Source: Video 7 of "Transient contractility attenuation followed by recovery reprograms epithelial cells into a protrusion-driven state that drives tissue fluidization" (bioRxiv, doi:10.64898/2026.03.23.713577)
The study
The authors treat MDCK (dog kidney epithelial) cells with the myosin II inhibitor blebbistatin for 16 h, wash it out, allow 4 h of recovery and reseed them (blebbistatin-washout, BWO). Controls get DMSO and the same washout (DWO). They compare movement, mechanics and ERK signalling in the two.

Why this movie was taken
It is part of a set of inhibitor tests. CK-666 (100 µM), which inhibits the Arp2/3 complex and so actin-based protrusions such as lamellipodia, is added at time zero. Left panel DWO, right panel BWO, both monolayers. Cells express EKAREV-NLS, a nuclear FRET sensor of ERK activity, so only nuclei are visible. Hue gives the FRET/CFP ratio (ERK activity); brightness gives FRET-channel intensity. No colour scale is shown in the frames; warmer colours probably mean higher activity, but this is not stated in the text. Confocal, 20× objective, one frame per 5 min; printed clock from −180 to 360 min. Scale bar 100 µm.

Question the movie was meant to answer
Do ERK activity patterns and cell movement depend on Arp2/3 activity, and does this differ between DWO and BWO cells?

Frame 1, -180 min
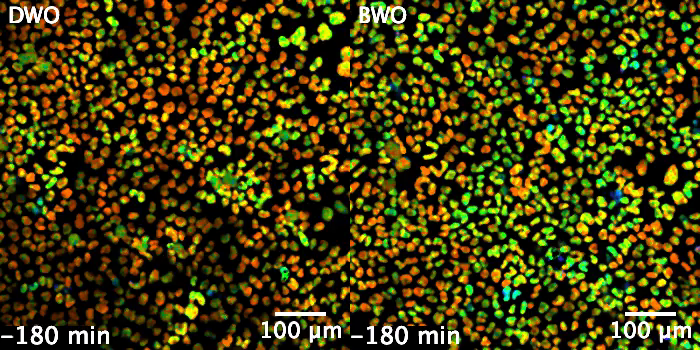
Both panels show confluent MDCK monolayers three hours before Arp2/3 is blocked, with ERK activity already varying from cell to cell. Only nuclei are visible because the EKAREV-NLS sensor is confined there: when ERK phosphorylates it, the FRET/CFP ratio rises. In other MDCK work, stretch activates ERK through EGFR, ERK promotes actomyosin contraction, and the contracting cell pulls on its neighbours, so activity travels as waves that guide collective movement. Arp2/3 supplies the branched actin that drives lamellipodia, including cryptic ones beneath neighbouring cells. CK-666 will test whether that protrusive arm is needed to keep cells moving and ERK patterned, and whether past myosin II inhibition changes the dependence.

At this baseline, most DWO cells share a similar ratio, probably high, interrupted by small clusters of lower ratio. BWO cells are more mixed: broad groups of probably lower activity adjoin higher-activity groups, and the close-up shows neighbouring nuclei that differ sharply. Many BWO nuclei are elongated or bent, perhaps deformed by crowding or traction, and a few outsized nuclei in both sheets may be polyploid. Scattered very-low-ratio, irregular remnants are probably dying cells. One frame cannot show whether these patches are travelling waves or whether the cells are migrating.

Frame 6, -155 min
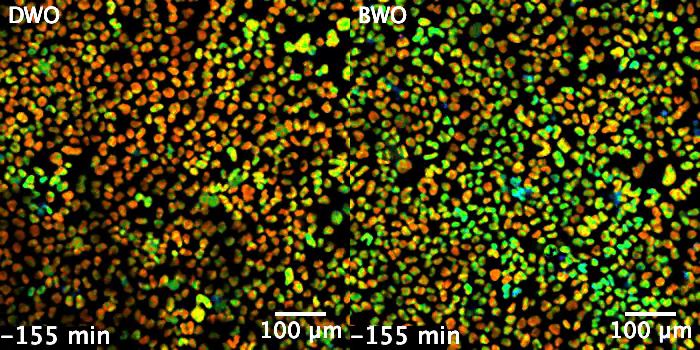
Before any Arp2/3 inhibition, the DWO sheet is already migrating collectively: its cells flow together toward the lower right at about 0.5 µm/min, roughly half a cell spacing over this interval, while BWO cells jostle at about 0.2 µm/min with no common direction. The BWO panel shows no matching shift, so this is tissue flow rather than stage drift.

ERK activity also switches in local groups within minutes. In DWO, the cells packed around a large, diffuse body move from lower to probably higher ratio over about 15 min, and a second low-ratio group nearby follows a similar course. These cells keep their neighbours while moving, so the change is phosphorylation and dephosphorylation of the sensor inside them. In BWO, a compact group near the middle of the sheet goes from high to very low ratio, which could be ERK switching off or sensor failing in dying cells, and low activity deepens toward the lower right.

The diffuse DWO body is probably a cell rounding for mitosis or being extruded, its sensor no longer confined to a compact nucleus. In other epithelia, dying cells trigger ERK waves in neighbours (PMC9499537), which could explain the rise here.

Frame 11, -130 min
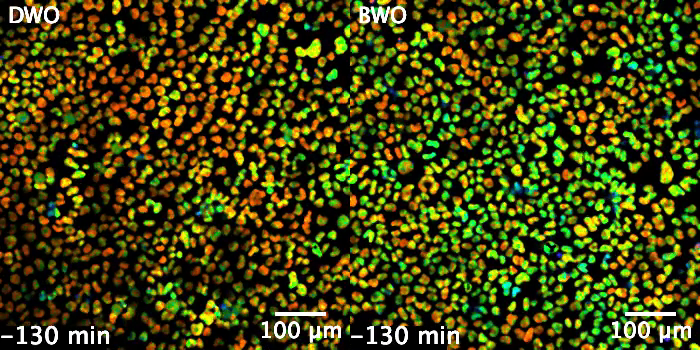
In BWO, lower ERK activity now spreads through much of the central and right-hand sheet. Between about -145 and -135 min, many nuclei there shift to a lower ratio, including near the upper right, while some in the lower-right patch rise again. BWO cells have no net drift, so activity is moving through the cells rather than with them. The compact very-low-ratio group near the middle dims into irregular remnants, which favours dying cells over ERK switching off.

DWO keeps flowing together toward the lower right, now at about 0.6 µm/min, and stays mostly at the probably high ratio, with changes centred on diffuse bodies that travel with the sheet. One gains a very-low-ratio fragment by -145 min, favouring death or extrusion over mitosis. Another disperses by about -135 min, leaving a tight cluster of nuclei, as if neighbours were closing in. Two more appear nearby; these could be mitotic cells releasing sensor after nuclear envelope breakdown.

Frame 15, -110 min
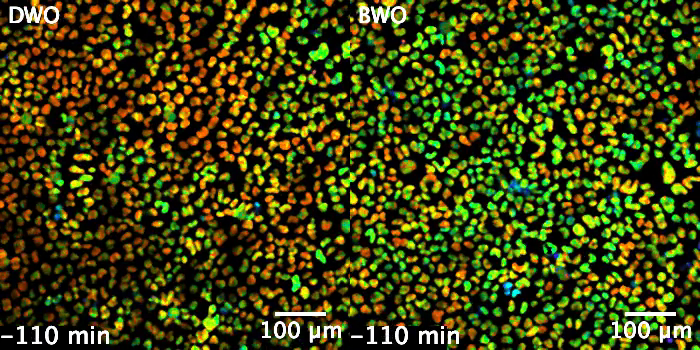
In BWO, the low-ERK territory is reorganizing: cells in the upper left, many of them at a high ratio at -130 min, fall to a lower one by -110 min, while some in the lower right recover. In the lower right the low zone shifts leftward at roughly 2-3 µm/min, about ten times faster than the cells themselves, so ERK activity passes through cells there. In the upper right the pattern instead drifts rightward, so the sheet is not carrying one common wave.

DWO keeps flowing toward the lower right at about 0.7 µm/min, and its patches of ratio mostly ride along with the cells. Its upper-right cells drift to a lower ratio, beside a neighbouring band that stays high. Right of centre, an enlarged high-ratio nucleus turns diffuse and low-ratio within 5 min, condenses at a very low ratio, then shrinks to a speck by -110 min. This is probably apoptosis with extrusion; so abrupt a fall may reflect sensor breakdown, possibly caspase cleavage, rather than ERK switching off. Its neighbours show no clear ERK pulse. Another cell turns diffuse but persists without fragmenting, which better fits mitosis.

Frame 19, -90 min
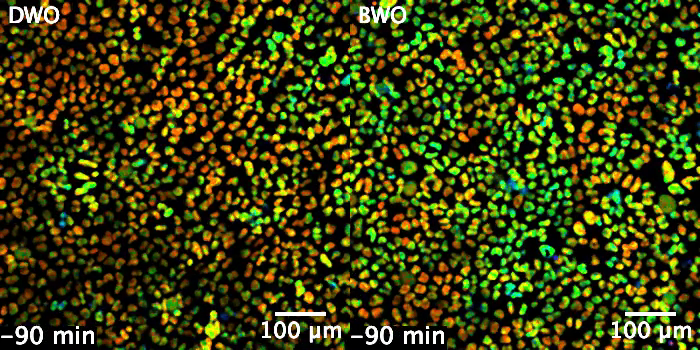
ERK activity keeps redistributing through the BWO sheet: cells in the upper right-centre recover to a probably high ratio, while low activity persists in the upper left and along a broad band through the centre. Recovery behind the low zone fits the leftward shift seen in the lower half, but lower-central cells stay low, so the sheet is not passing one uniform wave. Several BWO cells turn diffuse, including one beside the very large nucleus near the right edge. Those that keep a smooth, round outline are probably mitotic.

In DWO, the lower-ratio territory in the upper right extends modestly toward the centre, with cells at its border falling gradually while those farther left stay high. The whole sheet travels about 14 µm toward the lower right in these 20 min, so the low zone expands against the flow: its spread is signalling within cells, not cells carried in. The remnant of the probable apoptotic cell fades almost completely, consistent with clearance or loss from the focal plane, again without a clear ERK pulse in its neighbours.

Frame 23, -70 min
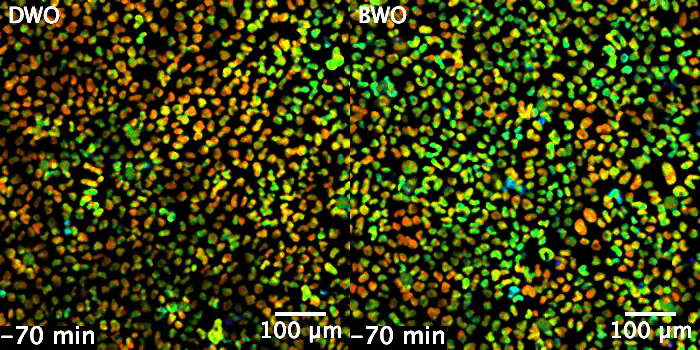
ERK activity is redistributing in both sheets without a sharp front. In BWO, cells across the left-centre settle at a lower ratio, while some lower-central cells that stayed low at -90 min begin to recover. The outsized nuclei right of centre and near the right edge rise to a probably higher ratio, so probable polyploidy does not stop these cells from modulating ERK. The sheet looks more like interleaved patches than one wave.

A BWO cell above centre turns diffuse by about -80 min and is replaced by a compact, very-low-ratio body at -70 min, probably an apoptotic cell. Adjacent cells have a high ratio, but some already did at -90 min, so this is weak evidence for a death-triggered pulse.

DWO migrates at its fastest here, about 0.7 µm/min, with nearly all cells heading the same way. Its upper-right low zone persists with little advance, while three parallel elongated nuclei left of centre rise in ratio. Neighbours keep their order while the sheet moves, so it flows as one coherent body rather than as cells exchanging places.

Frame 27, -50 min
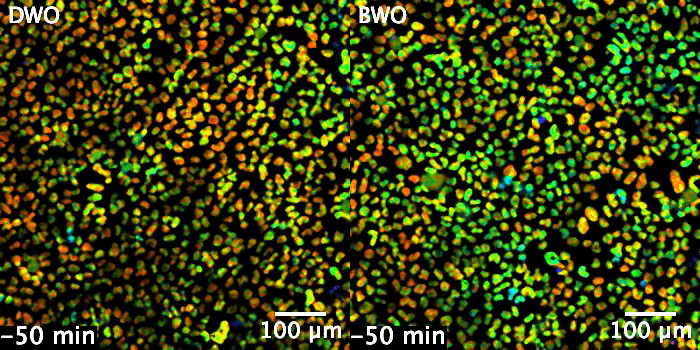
In BWO, ERK activity reverses again in large territories. Cells in the upper right fall to a lower ratio, most clearly between -55 and -50 min, though part of this area had recovered by -90 min. Cells in the upper left and along the left edge, low at -70 min, climb back modestly, while a high-ratio cluster in the lower left subsides. BWO cells move only about 0.3 µm/min and in no common direction, so the same cells can drop, recover and drop again, which suggests recurrent ERK pulses and feedback rather than fixed cell states, although I see no sharp front.

Left of centre in BWO, a large, bent nucleus gives way to a broad diffuse body by -55 min that persists at -50 min. Mitotic entry, with sensor spreading as the envelope breaks down, and extrusion are both possible.

DWO stays mostly high and keeps flowing toward the lower right at about 0.7 µm/min. A cell beside the parallel elongated nuclei turns diffuse at -55 min and is smaller and lower-ratio by -50 min; division and extrusion both remain possible. Its neighbours show no clear shared pulse.

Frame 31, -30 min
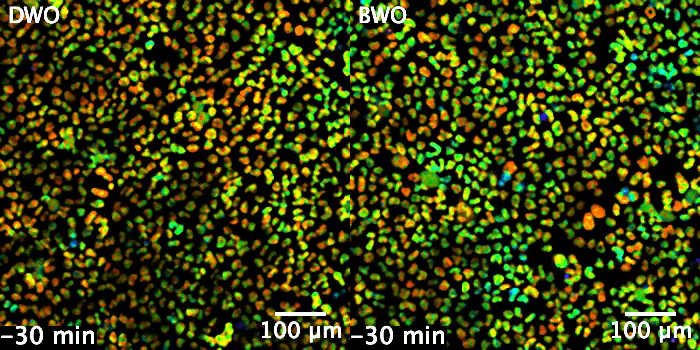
ERK activity continues to rise and fall in neighbouring territories, with both sheets still uninhibited. In BWO, the upper-right low zone retreats toward the right edge. Cells on its inner side, including the fan-shaped nuclear cluster, recover to a higher ratio by -30 min, while those nearest the edge stay low. Part of the lower-central low group recovers too, including the large ring-like nucleus beside the gap. The paired outsized nuclei right of centre climb steadily. Recovery within about 20 min fits pulse-like signalling with feedback, but the retreat has no sharp front.

In DWO, the central high-ratio band loses its uniformity as cells drop individually, a modest change. Within it, a cell turns diffuse at about -35 min and looks broader at -30 min, consistent with mitotic entry; extrusion remains possible. No coordinated neighbour pulse follows.

The diffuse BWO body left of centre persists for about 25 min without fragmenting; I see no daughters, so mitosis and extrusion stay open. DWO still flows coherently at about 0.7 µm/min, whereas BWO cells move about 0.3 µm/min in varied directions.

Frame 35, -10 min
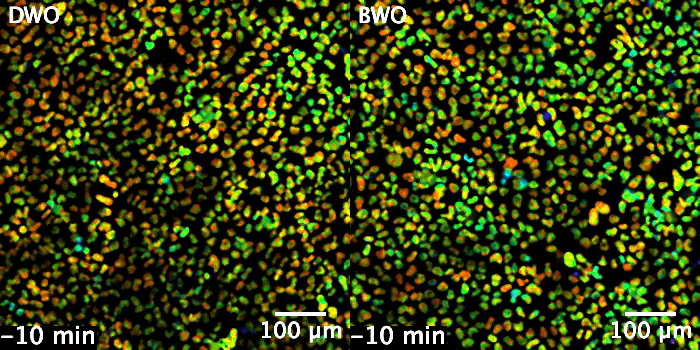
ERK activity keeps turning over in patches in both sheets just before Arp2/3 is blocked, giving a moving baseline for CK-666. In BWO, cells along the upper-right edge recover part of their ratio, while left-centre cells and a group near the right edge, below that zone, settle lower. The paired outsized nuclei, which had been climbing, ease down by -10 min, so their rise was a pulse. In DWO, the central and upper-right cells drift lower, thinning the high-ratio band, part of a slow decline in ratio across that sheet since -180 min. Its cells still migrate together at about 0.6 µm/min.

The diffuse DWO body above the parallel elongated nuclei breaks up and is largely gone by -15 min. Those nuclei stay high throughout, so its loss triggers no obvious new pulse in them. Farther right, a compact very-low-ratio body appears by -20 min and persists, probably a dying cell.

The diffuse BWO body left of centre shrinks and fades amid bent, radially arranged nuclei, without visible daughters, which favours extrusion over mitosis.

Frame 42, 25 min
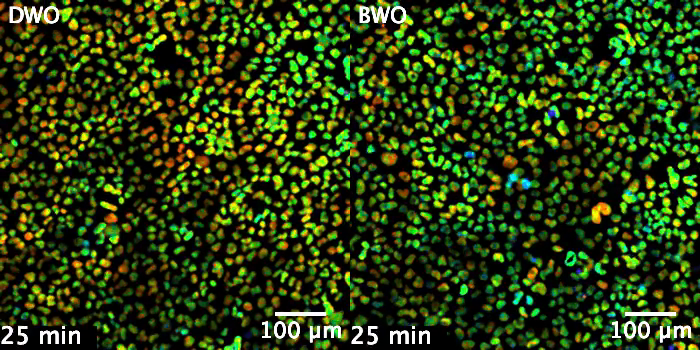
After CK-666 addition, ERK activity shifts across both sheets in opposite directions and cell movement falls. BWO's rise starts in patches at 0 min and peaks at 5 min, when most cells reach a probably high ratio; by 10 min it is already fading, upper right first, and by 25 min most cells are low. The paired outsized nuclei and a large left-hand nucleus stay higher, so their deactivation lags. DWO instead dips almost sheet-wide at 10-15 min, then recovers from the centre and left, while the upper right stays low.

Both fields jump together between -5 and 0 min, so the 0 min frame follows handling of the dish and the rise fits addition. Fluid alone can pulse ERK, but the companion receptor-inhibitor movies show no such surge at addition. Still, no vehicle is shown. Losing branched actin could change cortical tension or receptor signalling, and the rapid BWO fall fits negative feedback.

Within about 15 min DWO's flow drops from about 0.6 to 0.3 µm/min and BWO's movement from about 0.3 to below 0.2, so protrusion probably drives part of both. In DWO, nuclei ring two diffuse central bodies, suggesting extrusion.

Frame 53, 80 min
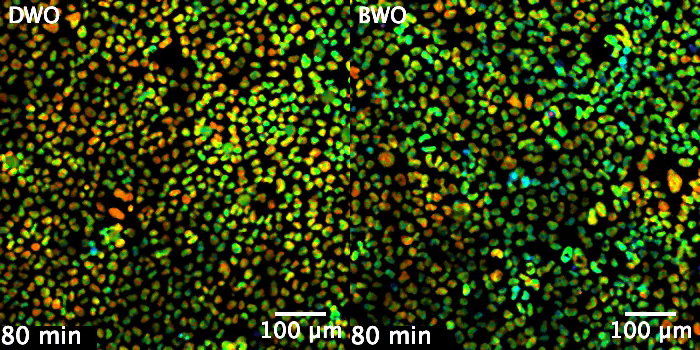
ERK can switch back on with Arp2/3 blocked, so BWO's earlier collapse was a trough, not a permanent shutdown. Low activity deepens across most of BWO until 40-50 min, and the lagging outsized nuclei drop too. Cells then reactivate from separate places: first beside the gap near the right edge by 60 min, then in a small group above centre and along the left and lower left by 70-80 min. In the upper right, a pulse of activity travels rightward at roughly 3-4 µm/min, far faster than the cells move, as a relay between neighbours would. If CK-666 is fully effective, branched actin is not essential for new activation or for its spread.

DWO recovers earlier and more evenly: its upper-right cells rise by 45-60 min, and the elongated nuclei stay very high from 35 min. Additional diffuse bodies appear; the central one, ringed by nuclei, lasts throughout, which favours extrusion over mitosis. No distinct pulse surrounds it.

Movement stays reduced: DWO still flows toward the lower right but at about 0.25 µm/min, less than half its earlier rate, and BWO cells move only 0.15-0.18 µm/min.

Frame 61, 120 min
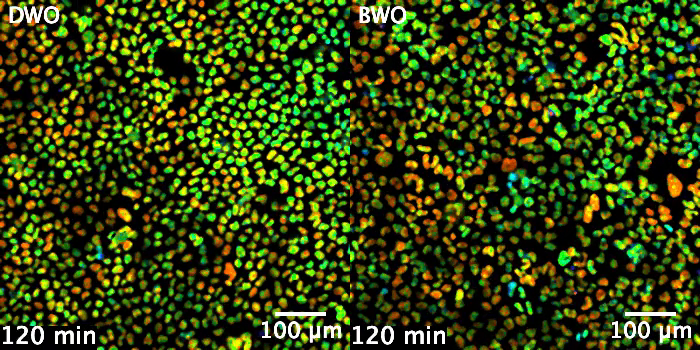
Individual BWO territories complete a second ERK pulse with Arp2/3 blocked. Cells below the gap near the right edge, high at 80 min, drop by 85-95 min and rise again by 115-120 min. The fan-shaped cluster also rises late, peaking near 115 min, while reactivation spreads from the left and above centre into much of the middle; the upper right stays mixed, with pulses still passing rightward. Propagation therefore probably does not need branched actin, if inhibition is complete. BWO cells meanwhile start to flow together toward the left, at about 0.2 µm/min, opposite to those pulses. In other MDCK sheets, cells migrate against ERK waves (PMC7892579).

DWO drifts the other way: the left loses its highest ratios, the right falls further by 105-120 min, and the elongated nuclei ease down. Its flow stays slow, about 0.25 µm/min.

The two central DWO bodies merge, gain very-low-ratio fragments and shrink to a small remnant as neighbouring nuclei occupy their place. This strengthens extrusion, and suggests local closure can proceed under CK-666, perhaps by actomyosin contraction. No neighbour-wide pulse accompanies it.

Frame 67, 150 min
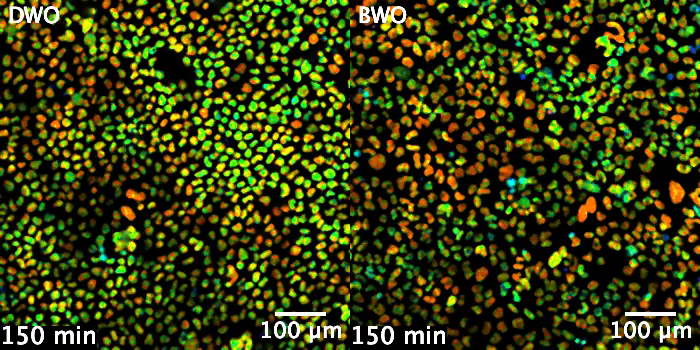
ERK activation spreads through most of the left and centre of the BWO sheet, so with Arp2/3 blocked a broad territory now rises nearly together. Mid-sheet cells still mixed at 120 min climb gradually to a probably high ratio by 140-150 min. The paired outsized nuclei rise too, as does the bent nucleus at the upper right, while the fan-shaped cluster remains comparatively low. As the sheet becomes ERK-high, its leftward flow doubles to about 0.4 µm/min, faster than its cells moved before CK-666, so movement recovers without, presumably, branched actin. ERK-driven contractility could power this, but nothing here reports force.

DWO changes less: its right-hand cells recover modestly, and the elongated nuclei return to a high ratio by about 130 min. Its flow remains slow, about 0.2 µm/min.

Near the centre of BWO, a diffuse body beside very-low-ratio remnants becomes rounder by 145-150 min, with small nuclei curving around it. This probably marks extrusion, though mitotic rounding is possible. The ring-like nucleus beside the lower gap rises in ratio and loses its central hole; its lobed outline may include a smaller neighbour. That gap begins to widen.

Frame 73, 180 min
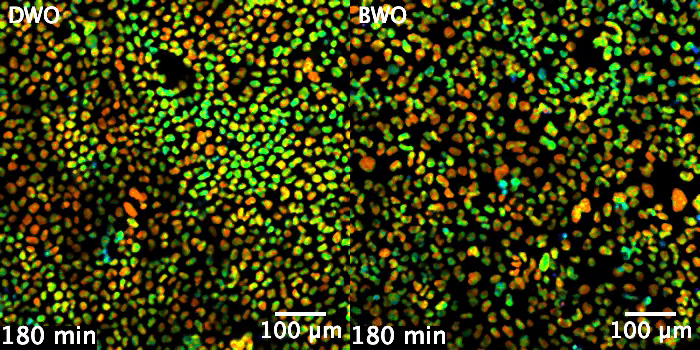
BWO leaves its broad ERK-high phase while its cells move fastest: from about 155 min, cells in the left and upper left slip from uniformly high to mixed ratios, and the bent upper-right nucleus falls steadily, while many around and below the right-hand gap rise. The paired outsized nuclei ease only near the end; the one by the right edge stays high. The cells flow left and downward at up to 0.5 µm/min, the left side ahead of the right, so the sheet is stretched by roughly 8% an hour and its gaps grow. This outflow explains much of the thinning nuclei.

In DWO, pulses now travel as waves. Activity on the left, especially the lower left, climbs from about 165 min, and the high zone advances leftward at roughly 3-5 µm/min while cells creep the other way at about 0.2 µm/min. Opposed wave and flow are typical of ERK waves in other MDCK sheets (PMC7892579), and here they run with Arp2/3 presumably blocked. The right-centre stays low. A diffuse body below the elongated nuclei shrinks to very-low-ratio fragments, probably death with extrusion.

BWO's central diffuse body fades by 170 min without visible daughters, favouring extrusion.

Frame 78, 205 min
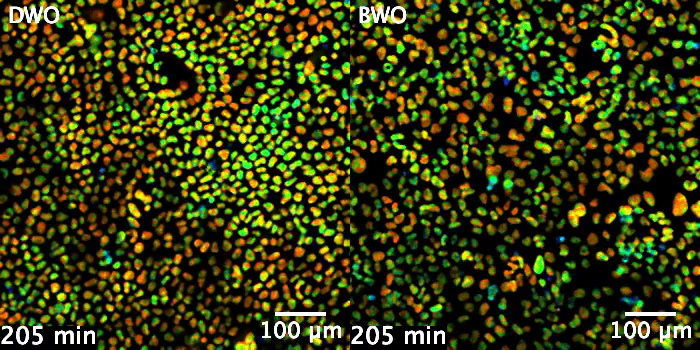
Both sheets turn over their ERK territories again, so activity remains dynamic more than three hours into CK-666. BWO's left and left-centre cells continue down to mostly lower ratios by 200-205 min, and the cluster below the right-hand gap, which had been rising, falls too. Cells on the inner side of the fan-shaped cluster and the bent upper-right nucleus instead climb, while the right-centre and the outsized nuclei stay probably high. The sheet still flows left and downward at about 0.45 µm/min and keeps spreading, so gaps widen as ERK declines.

In DWO, the high-ratio pulse on the lower left passes out leftward and the cells behind it fall, as in a travelling wave with a refractory tail. The right-centre low zone partly recovers and the lower right rises, so the sheet becomes more even. The elongated nuclei hold high until about 195 min, then drop. Flow stays slow, about 0.25 µm/min, against the wave.

In DWO's upper right, a cell turns diffuse by 200 min, possibly entering mitosis or extruding. The two compact low-ratio bodies in central BWO persist, probably dying cells not yet cleared, with no distinct pulse around them.

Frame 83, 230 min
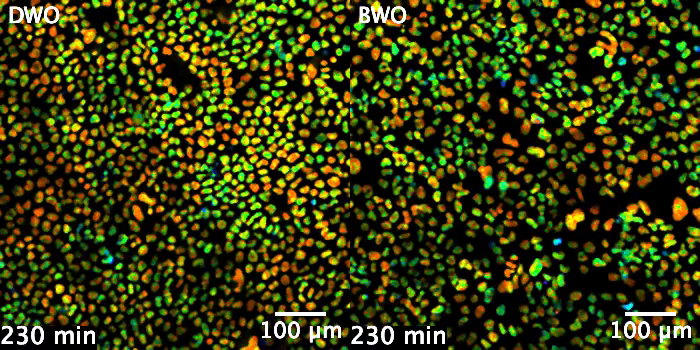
BWO's right-hand gap opens: from roughly 4,400 µm² at 210 min it joins neighbouring cell-free space into about 9,000 µm² by 230 min. The left of the sheet flows leftward while the upper right moves downward, so cells are being pulled apart faster than they can spread across the space. Loss of lamellipodia under CK-666 could leave them unable to refill it, though weakened cohesion is possible. The bent upper-right nucleus keeps climbing while cells close by stay low, and the outsized nuclei stay high.

In DWO, cells around a gap in the upper-centre draw closer: it has lost about a quarter of its area since 150 min, so local closure proceeds under CK-666. An actomyosin ring or spreading without branched actin could do this. Cells along its right side rise in ERK ratio by 215-220 min; stretch-activated EGFR signalling could explain that, although the rise merges with a broader recovery of the right-centre. A second high-ratio pulse crosses the lower left from about 215 min, again moving leftward against the slow flow of about 0.3 µm/min. The elongated nuclei return to a high ratio by about 215 min, reversing their brief fall.

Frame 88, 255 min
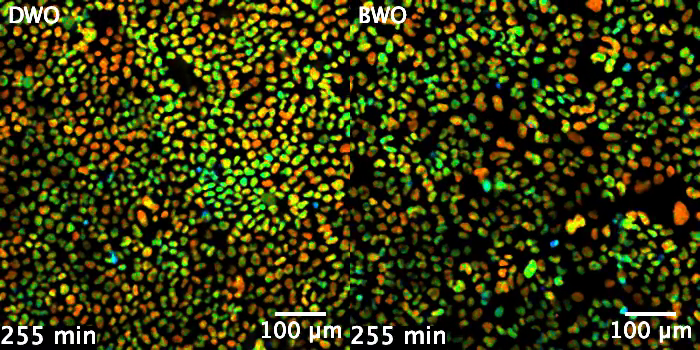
ERK waves continue through DWO four hours into CK-666. The upper-left cells climb to a probably high ratio from about 245 min while many in the lower left, high at 230 min, fall, and the pattern as a whole moves leftward and upward at roughly 2-3 µm/min in each direction. The cells flow slowly the opposite way, rightward and downward at 0.3-0.35 µm/min, so activation is passed from cell to cell. The central low-ratio group spreads somewhat rightward among cells that had recently recovered.

Just right of DWO's low group, a cell turns diffuse by about 245-250 min and drops in ratio by 255 min, consistent with mitotic entry or early extrusion. The upper-centre gap narrows a little further.

BWO's ERK pattern, in contrast, settles: territories now change only gradually. Cells along the upper margin of the right-hand gap stay or become high, while much of the left remains low or mixed. The gap exceeds 10,000 µm² and does not close, so high ERK at its edge does not produce visible advance here. Flow eases to about 0.3 µm/min.

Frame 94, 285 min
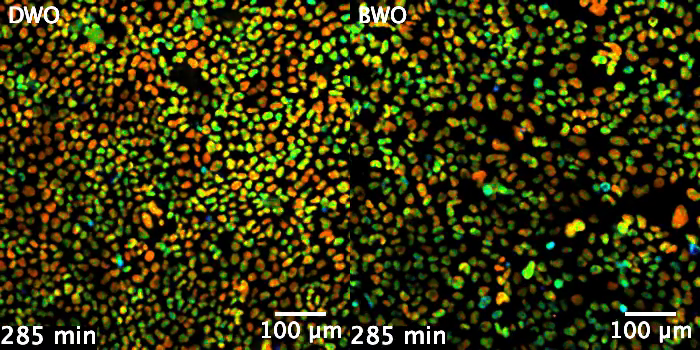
Cells in DWO's central low-ERK group switch ERK back on, showing that reactivation still occurs nearly five hours into CK-666. Between about 265 and 280 min, most climb to a mixed or probably high ratio, and the contrast with their neighbours fades. On the left, the high zone that began in the upper left moves toward the edge and downward, strongly by 275-280 min; across the sheet the pattern still shifts leftward at about 3 µm/min. Cells flow the other way, now quickening to 0.4 µm/min, so migration is recovering with the drug still present.

A large, bright DWO cell near the upper-left gap turns diffuse and drops in ratio between 270 and 275 min, consistent with nuclear envelope breakdown. The diffuse cell beside the central group flattens by 285 min without visible daughters, leaving division or extrusion open. The upper-centre gap, smallest near 270 min, starts to reopen.

BWO changes less: the bent upper-right nucleus reaches a higher ratio, while some cells bordering the right-hand gap fall. Very-low-ratio bodies near the gap and right edge are probably dying cells. The gap keeps widening, to about 13,000 µm².

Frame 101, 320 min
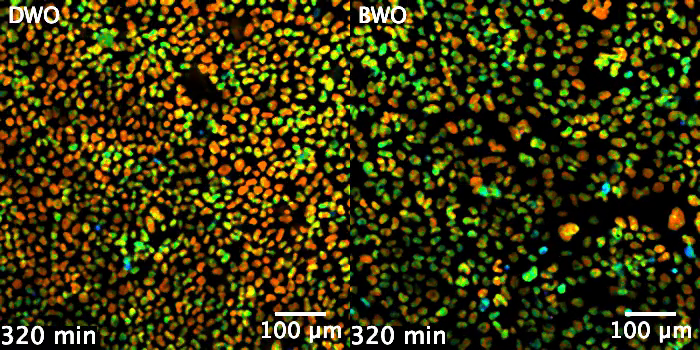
Cells across DWO's right-centre switch ERK on nearly together more than five hours into CK-666. Their ratios are mixed until 300 min, then most rise to probably high by 310 min and remain there through 320 min, as activity increases across much of the sheet. Near-synchronous activation over many cell diameters without a resolved front fits shared recovery from feedback or a fast relay between neighbours; if inhibition is complete, neither needs branched actin. The sheet's flow accelerates with it, from about 0.4 to nearly 0.6 µm/min. Farther left, small groups fall instead, including cells beside a very-low-ratio remnant below the elongated nuclei.

Above the activating area, a DWO cell turns diffuse by about 300 min and shrinks by 320 min, leaving mitosis or extrusion open. The earlier flattened body fades, and a faint high-ratio patch with small nuclei occupies its site by 310 min; this could be sensor returning to daughter nuclei, but I cannot trace a division. The upper-centre gap has reopened to about its size at 150 min.

BWO changes little. The bent upper-right nucleus falls, ending its long rise, the outsized nuclei stay high, and the large gap stays open. Flow slows to about 0.2 µm/min.

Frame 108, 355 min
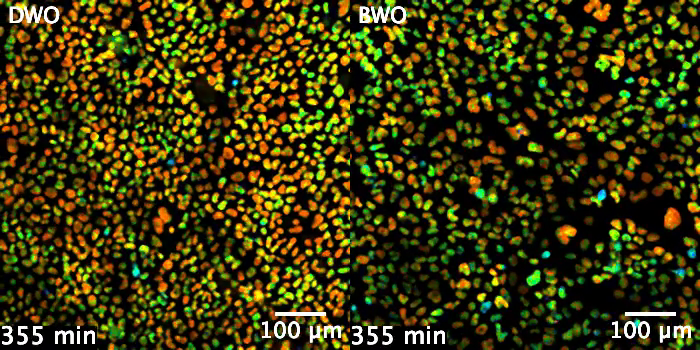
Cells in DWO's right-centre begin switching ERK off about half an hour after their near-synchronous activation, as expected of feedback-limited pulses. They decay patchily: the uniformly high territory breaks into mixed ratios by 340-350 min, with lower values toward its right side and no sharp front. The elongated nuclei instead rise strongly by 340 min and stay high. The sheet now flows toward the lower right at about 0.65 µm/min, close to its rate before CK-666, so the early slowing was not permanent; adaptation or loss of drug activity could explain this.

The diffuse DWO cell above that territory spreads at 325-330 min and is gone by 340 min, its site occupied by nuclei. This favours extrusion, though unseen daughters remain possible. Beside the upper-centre gap, a low-ratio cell condenses into a compact remnant by 340 min, probably dying; the gap narrows modestly as it travels with the sheet.

BWO changes modestly: cells across the upper centre partly recover, while the cluster below the right-hand gap falls by 350-355 min. The outsized nuclei stay high. Its ERK pattern is now nearly fixed, and its cells move about 0.2 µm/min, so the two sheets diverge.

